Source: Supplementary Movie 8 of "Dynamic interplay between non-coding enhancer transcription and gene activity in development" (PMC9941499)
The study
The authors film living Drosophila melanogaster embryos at nuclear cycle 14, tagging a reporter gene and its enhancer with different RNA stem-loops so that transcription of each can be followed in single nuclei, and ask how the two are related.

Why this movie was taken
It is the low-magnification view of a reporter carrying a natural enhancer, the Ubx bx region enhancer (BRE), in its original orientation. The BRE is fused to PP7 repeats and placed downstream of an MS2-yellow reporter gene. Maximum projection, single panel. Magenta: PP7 (mCherry-PCP), RNA made from the enhancer region. Green: MS2 (MCP-GFP), RNA made from the reporter gene. Active transcription sites would appear as dots within nuclei. Blue: His2Av-eBFP2, nuclei. Anterior left, lateral view. The printed clock runs from 0.0 to 50.0 min, about 17 s per frame; what zero corresponds to is not stated for this movie. Scale bar 30 µm.

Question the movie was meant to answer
Do MS2 and PP7 transcription signals appear in this embryo and, if so, where, when and in which nuclei?

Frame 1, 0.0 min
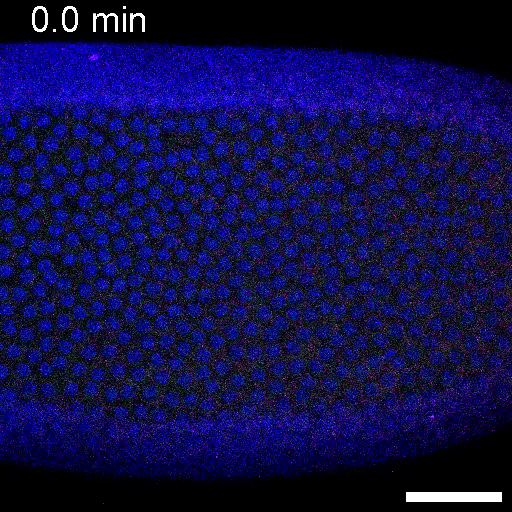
This is a syncytial Drosophila embryo, where thousands of nuclei lie in one layer beneath the surface and share a cytoplasm, so diffusing transcription factors can pattern them directly. During nuclear cycle 14, membranes grow down between the nuclei to form cells while zygotic transcription rises sharply. In other work, the BRE reads gap and pair-rule inputs, Hunchback among them, and early bithorax-complex enhancers of this kind switch a reporter on in a particular parasegment and in more posterior ones [PMC4548009]. Here the BRE sits downstream of *yellow*. Nascent *yellow* RNA carries MS2 loops that gather MCP-GFP, and RNA from the enhancer region carries PP7 loops that gather mCherry-PCP, so each active locus should become a nuclear dot. The experiment asks whether enhancer and gene are transcribed in the same nuclei, and at the same times.

At present the reporter appears silent or below detection: neither coat protein forms a convincing nuclear dot, and the faint PP7 specks lie mostly between nuclei, as expected of free coat protein. His2Av marks round interphase nuclei with no mitotic figures, about 4 µm wide and 5 µm apart, a density that fits cycle 14, probably early. Diffuse signal along both flanks hides nuclei there, so only the central surface toward the posterior pole can be judged.

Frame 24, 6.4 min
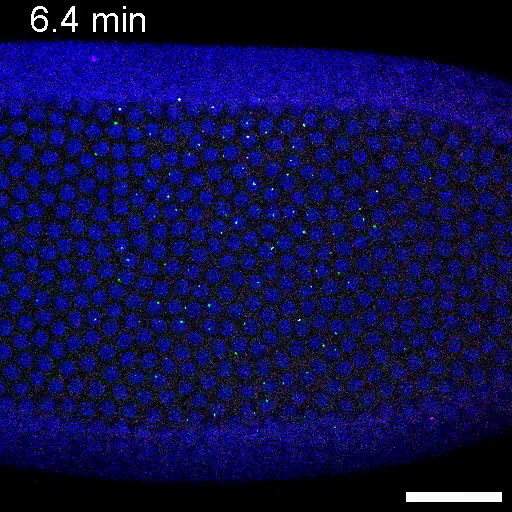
The reporter has switched on, in step with early cycle 14. MS2 dots appear in a few nuclei by about 2 min and then spread to roughly 90 detectable loci, so nascent *yellow* RNA is accumulating at individual loci. Active nuclei fill a broad, patchy mid-trunk band, densest toward one flank, while the posterior end and the most anterior nuclei in view stay almost silent. That fits positional control of the BRE, probably by gap and pair-rule factors, although sharp stripes have not emerged.

Until about 5 min the loci are essentially MS2 alone. By 6.4 min many also carry PP7, while others still show MS2 alone. Enhancer-region RNA thus becomes detectable later, at loci already making *yellow*. Polymerase could be starting within the BRE or reading through from *yellow*. In the same study's reporter without a start site at the enhancer, active MS2 loci carry no PP7; if the loops here lie the same way round, initiation in the BRE is likelier. Weaker PP7 detection could also produce part of the lag.

Nuclei have swollen slightly, from about 4.1 to 4.4 µm, and moved apart from about 5.2 to 5.9 µm, those at the anterior side sliding some 6 µm anteriorly. Such relaxation is expected after mitosis 13, supporting the early cycle 14 assignment.

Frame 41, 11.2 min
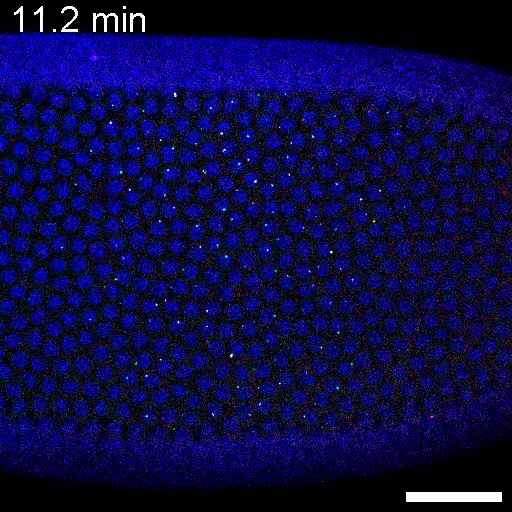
Active loci now mostly carry both RNAs: transcription is being sustained at a plateau across the mid-trunk band, and enhancer-region RNA has caught up with *yellow* RNA. Near one flank, a bright locus with MS2 alone at 6.4 min gains PP7 over the next two to three minutes and keeps both signals through 11.2 min; a neighbouring locus follows slightly later. Most early loci behave this way, gaining PP7 about 2.5 min after MS2, which strengthens the inference that PP7 lags. Read-through from *yellow* would give this order if the PP7 loops follow in the same direction, but later initiation within the BRE gives it too, and weaker PP7 detection could lengthen the lag.

Coupling is not uniform, since some loci still show mainly MS2 and a few look PP7-rich. That mix could reflect unsynchronised bursts, separate initiation, or RNAs released at different times.

The band has not sharpened into stripes, and the most anterior and posterior nuclei remain largely silent, so positional restriction persists while its refinement has yet to appear. Nuclear size is essentially unchanged, consistent with continuing interphase.

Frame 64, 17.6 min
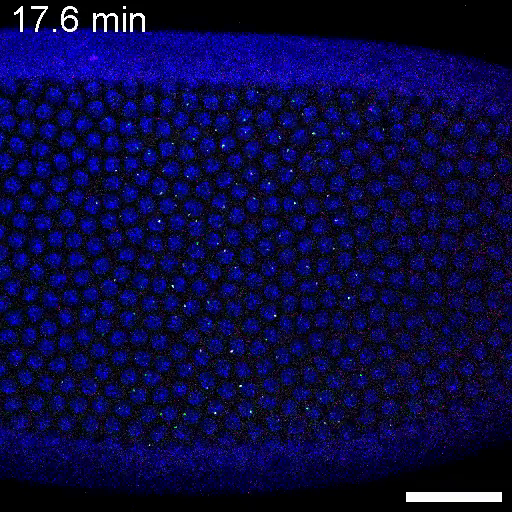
The reporter's output is starting to ebb after its broad early wave: through about 15 min, mid-trunk loci keep firing, but by 17.6 min bright dots are fewer and many remaining ones are fainter. Individual loci show intermittent activity. One at the anterior edge of the band carries both RNAs at 11.2 min, becomes more MS2-rich around 13–14 min, shows both weakly again near 15 min, then is no longer detectable. A changing mix within one locus favours fluctuating initiation or RNA release, which a fixed difference in detection would not explain by itself.

The loss is clearest at the band's anterior edge near one flank, possibly the first refinement by repressors such as Hunchback. Bursts simply ending, or coat-protein bleaching and depth, could also thin the dots; nuclear His2Av has not faded in parallel. Many surviving loci still carry both RNAs, so neither signal has clearly outlasted the other. The poleward nuclei stay largely silent, no sharp stripes are evident, and the nuclei remain in interphase.

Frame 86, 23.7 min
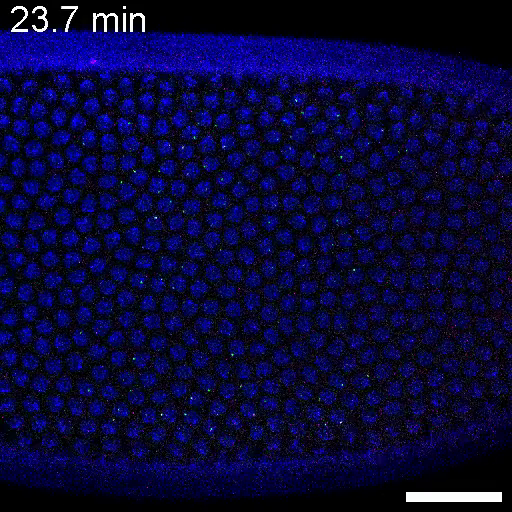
The *yellow* reporter has stepped down to a lower level rather than shutting off: detectable MS2 loci fall from about 90 to 65 by 20 min and then hold through 23.7 min. Enhancer-region RNA falls a little further, because PP7 relative to MS2 is about a fifth lower than at 17.6 min and somewhat more loci show MS2 nearly alone. Most loci still carry both RNAs, so this is an early drift in favour of *yellow*, not loss of PP7. Less initiation in the BRE could cause it, but PP7 may simply drop below detection first, since it was also the later signal to appear.

Individual loci still fluctuate. One near the anterior edge of the band stays active throughout, turning MS2-rich around 22.6 min and paler again at 23.7 min, so its PP7 contribution varies rather than being lost.

The central surface has emptied most: its active loci drop from about 20 to 8, while the group near one flank keeps its number. This could be dorsoventral modulation, but nuclei in the centre may also be carrying their loci out of the imaged depth, and more nuclei are now visible at both flanks. Sharp stripes are still absent, and the nuclei remain in interphase.

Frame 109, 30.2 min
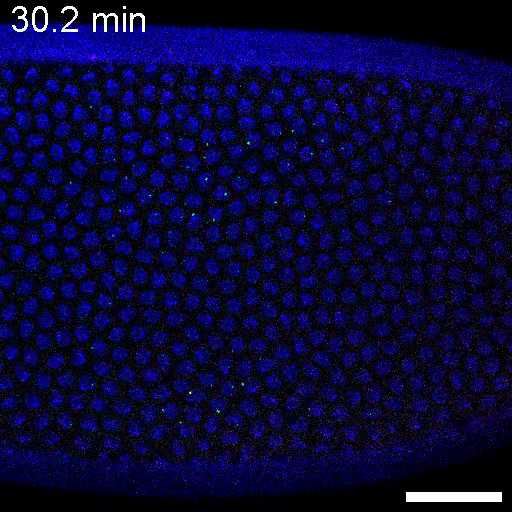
The reporter is settling into sparser activity: about 40 loci still make detectable *yellow* RNA, against about 65 at 23.7 min and 115 at the peak. At the band's anterior edge, two neighbouring MS2-rich loci last until about 26.8 min; one is lost by 27.9 min and the other is dim by 30.2 min. A nearby locus brightens around 26.0–26.8 min and then fades, so brief bursts still occur within the decline.

The remaining loci form two loose groups toward opposite flanks, while the central surface holds only three to five. This strengthens the dorsoventral pattern suspected earlier, but nuclei normally elongate during cellularisation, so deeper central loci could be leaving the imaged volume. Fading factor input or repression would also reduce firing. The flank groups share a similar anteroposterior position, perhaps an early stripe, though too few loci remain to tell.

PP7 has weakened relative to MS2, to about two-thirds of its 10–12 min share, and fewer loci look pale. Many still carry some PP7, so enhancer-region RNA is fading at active loci rather than gone. Nuclei shift slightly but remain in interphase.

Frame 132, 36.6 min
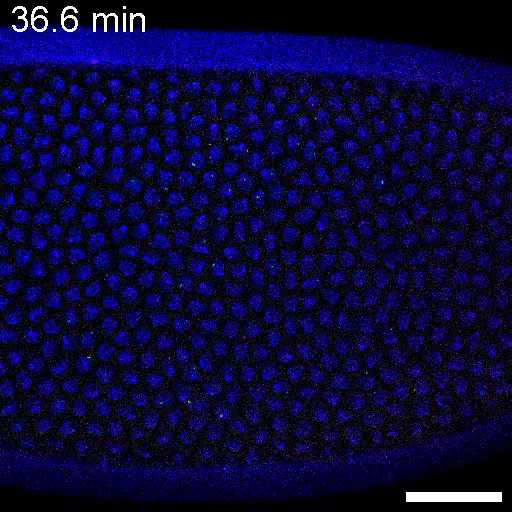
The reporter is declining slowly, with active loci firing briefly rather than continuously. Around 40 loci are detectable until about 34 min and about 30 at 36.6 min. Loci that switch on in this period stay visible for about 2 min, against about 9 min for those that switched on early, so initiation at the *yellow* promoter has probably become rarer, although weaker dots would also be lost sooner. The group near one flank keeps several bright loci through 34.4 min and then thins by about half.

The central surface is not fully silent: an MS2 locus is bright there around 34.4 min, and a few faint ones remain at 36.6 min. This weakens a simple dorsoventral pattern. Many of the remaining loci fall in a loose belt around the mid-trunk, compatible with a narrowing domain, but they are too sparse and scattered to call a stripe.

PP7 is now weak and confined to a minority of loci that also carry MS2; no sustained PP7-only activity emerges. Nuclei keep their size but look less round, as if packing during cellularisation, and remain in interphase.

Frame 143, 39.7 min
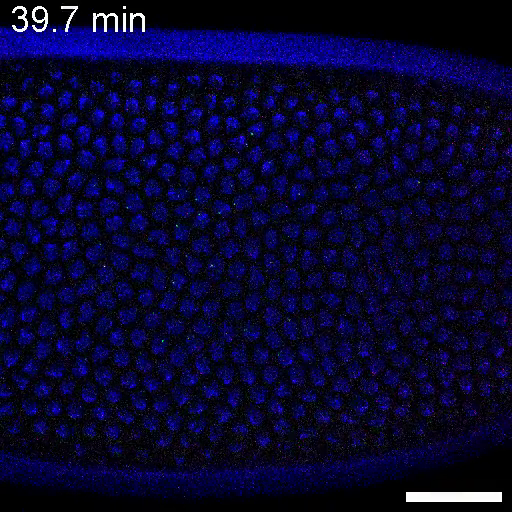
The reporter's activity shrinks from about 30 to about 20 loci that burst briefly, and these now lie mainly in the mid-trunk. The loci near one flank that were still bright at 36.6 min persist in part until about 38.5 min, then fall nearly silent. A cluster of MS2 loci continues to fire nearer the central surface. One of them is clear from about 38.0 to 39.1 min and dim by 39.7 min, as expected if the *yellow* promoter now fires only short, infrequent bursts. The flank-biased pattern I proposed at 30.2 min was therefore temporary, which fits patchy bursting or changing depth better than a fixed dorsoventral domain.

PP7 remains weakly at some of these loci, always with MS2, so enhancer-region RNA shows no late independent phase. Just after 38.0 min all three signals drop together within one frame. His2Av loss at that point therefore reports imaging rather than chromatin, and the weakest loci may be hidden.

Nuclei look larger, from about 4.5 to 5.0 µm, and less round in the mid-trunk and posterior, as if starting to tilt or flatten. They remain in interphase and no stripe is resolved.

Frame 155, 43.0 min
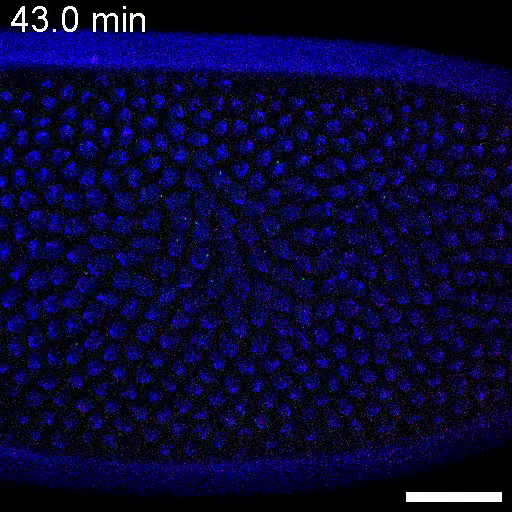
The embryo is changing shape while reporter transcription keeps falling, from about 20 to about 10 loci. From about 41 min, central nuclei lose their even lattice: many look stretched and tilted by 43.0 min, and those in the mid-trunk turn around a distorted patch. They are still interphase nuclei. The surrounding layer spreads: nuclei toward the anterior move about 2 µm anteriorly, and those toward the posterior about 4 µm posteriorly. I would guess that the newly formed cells are tilting or being pulled as gastrulation begins; nuclei that elongated upright during cellularisation would look oval once tilted. A second embryo carrying this reporter shows similar stretched, disordered nuclei toward 45–50 min, so mounting alone is a less likely cause. No furrow is visible, and a shift in depth could contribute.

The mid-trunk MS2 cluster is still bright at 40.2 min, then thins, leaving a few faint loci; one near the posterior of the band stays detectable from about 41.3 to 43.0 min. *yellow* initiation probably becomes rarer, though tilting may hide weak loci. A pale speck anteriorly persists as it drifts, with overlapping MS2 and PP7, but it sits near a nuclear margin and may not be a transcription site. Sustained PP7 alone and a sharp stripe remain absent.

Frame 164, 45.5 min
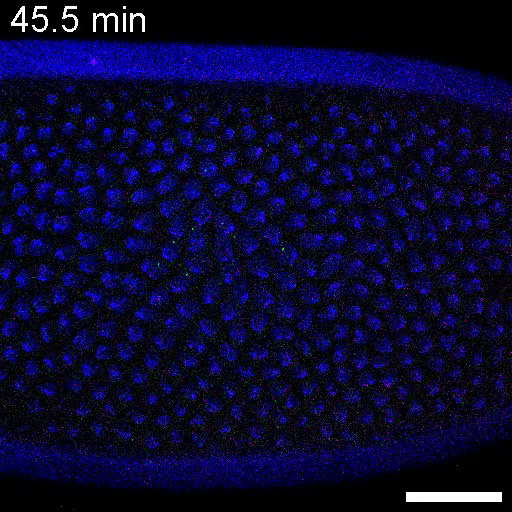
A small group of mid-trunk nuclei keeps transcribing *yellow*, and MS2 levels off at about nine detectable loci rather than fading to zero. Around the distorted central patch the count dips just after 43.0 min and returns by about 45 min. One locus at the anterior side of the patch stays detectable from 43.0 to 45.5 min. A second nearby is clear from about 44.1 min on, and another, posterior to the patch, is bright at 45.5 min. The *yellow* promoter therefore still initiates in a few cells, probably where activator input persists. A return of loci to better focus could explain the local dip and return. The active nuclei are clustered but too few to define a stripe.

These loci show mainly MS2. Faint PP7 specks without MS2 lie over nuclei elsewhere but are no brighter than background specks, so enhancer-region RNA is not recovering with *yellow* RNA.

Many nuclei look rounder and more evenly spaced again, although some within the central patch remain stretched. This partial recovery weakens my guess of steady pulling at gastrulation onset. Transient tissue movement or embryo rolling is now as plausible, since one flank has moved inward by about 4 µm and the central nuclei have moved with it. Nuclei remain in interphase.

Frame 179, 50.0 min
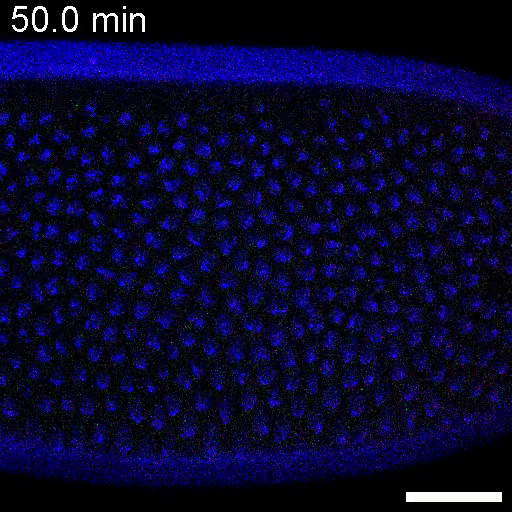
The last cluster of *yellow*-transcribing nuclei falls silent. Several loci beside the distorted patch are active at 46.4 min, and three to five are still clear between 47.5 and 48.0 min. From about 48.3 min only two remain; these stay detectable until 49.2 min, one of them fading on the way, and neither can be found at 49.4 or 50.0 min. The stepwise thinning fits *yellow* initiation stopping locus by locus. The final disappearance is less certain, because the whole nuclear layer moves toward one flank, starting near 46 min and fastest at the end, and could carry loci out of depth.

That movement, about 6 µm in the centre, reverses the drift before 45.5 min. It leaves the central nuclei smaller-looking and more evenly spaced, while elongated nuclei come into view edge-on beside the flank the layer is leaving. Rolling or tissue flow therefore explains the recovery better than local pulling, though morphogenesis could drive it. No furrow or mitosis is visible.

PP7 does not return as sites beside MS2. Across the movie, both RNAs appear mainly in mid-trunk nuclei, with PP7 detected later and fading earlier than MS2, and no sharp stripe emerges.

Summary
In the cycle 14 blastoderm, positional transcription factors probably act through the BRE to activate *yellow*. Nascent *yellow* RNA gathers MCP-GFP, and RNA from the enhancer region gathers mCherry-PCP, so active loci appear as nuclear dots. The embryo begins without convincing dots at 0.0 min. MS2 appears in a few nuclei by about 2 min and spreads through a broad mid-trunk band of about 115 loci by 8 min. PP7 follows about 2.5 min later at the same loci, and most carry both RNAs at 11.2 min. Activity holds until about 15 min, falls to about 65 loci by 20 min, then declines slowly to about 40 at 30 min and 20 at 40 min, while loci fluctuate individually and bursts become brief. PP7 fades faster, weakening relative to MS2 from about 20 min, but many MS2 loci still carry some at 30 min. Sparse MS2 bursts continue, ending with a mid-trunk cluster last detected at 49.2 min. Nuclei stay in interphase throughout but become stretched and disordered around 43.0 min as the layer spreads, then look smaller and more evenly spaced as it shifts back. No sharp stripe or furrow appears.

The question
Yes, both signals appear. MS2 is present from about 2 to 49 min and PP7 mainly from about 5 to 30 min, weakly after that, in scattered nuclei of a broad mid-trunk band; the anterior-most and posterior nuclei stay largely silent. Frames at 6.4, 11.2 and 17.6 min show the two RNAs overlapping in many nuclei, 30.2 min shows fewer loci with weaker PP7, and 0.0 and 50.0 min show almost none. The movie answers clearly that both RNAs are made, and where and when in broad terms. It answers only partly which nuclei make each, because PP7 is weak, dots are small, and late tissue movement may hide loci. It cannot by itself separate BRE initiation from read-through.

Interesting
1. PP7 appears later and fades sooner than MS2, here and in the study's higher-magnification movie of the same reporter. The BRE may initiate only once it is strongly active, or polymerase may read through from *yellow*; weaker PP7 detection could mimic both. The study's reporter without an enhancer start site makes MS2 but no PP7, which argues against read-through if its loops lie the same way round. I am fairly sure of the order, unsure of the cause. Swapping the loops, inserting a terminator after *yellow*, or deleting its promoter would test this.

2. Active loci thin without resolving into a sharp stripe. The centre empties first, between about 18 and 35 min, yet the last cluster lies in the mid-trunk centre. Activator input may fade while intermittent bursting obscures any stripe. Bleaching alone is unlikely, because MS2 dots of another reporter in the study stay bright beyond 40 min. My confidence is good for the decline and low for the cause, given possible depth loss. Summing activity per nucleus across embryos and imaging deeper, with Ftz or Hunchback perturbed, would help.

3. Central nuclei stretch and turn around a patch near 43.0 min while anterior and posterior neighbours move apart, then partly recover. A second embryo with this reporter also shows stretched nuclei toward 45–50 min, so early morphogenesis is plausible, but rolling or mounting pressure could contribute. The change is clear, its origin uncertain. A membrane marker and deeper stacks in unmounted or gently mounted embryos would distinguish them.

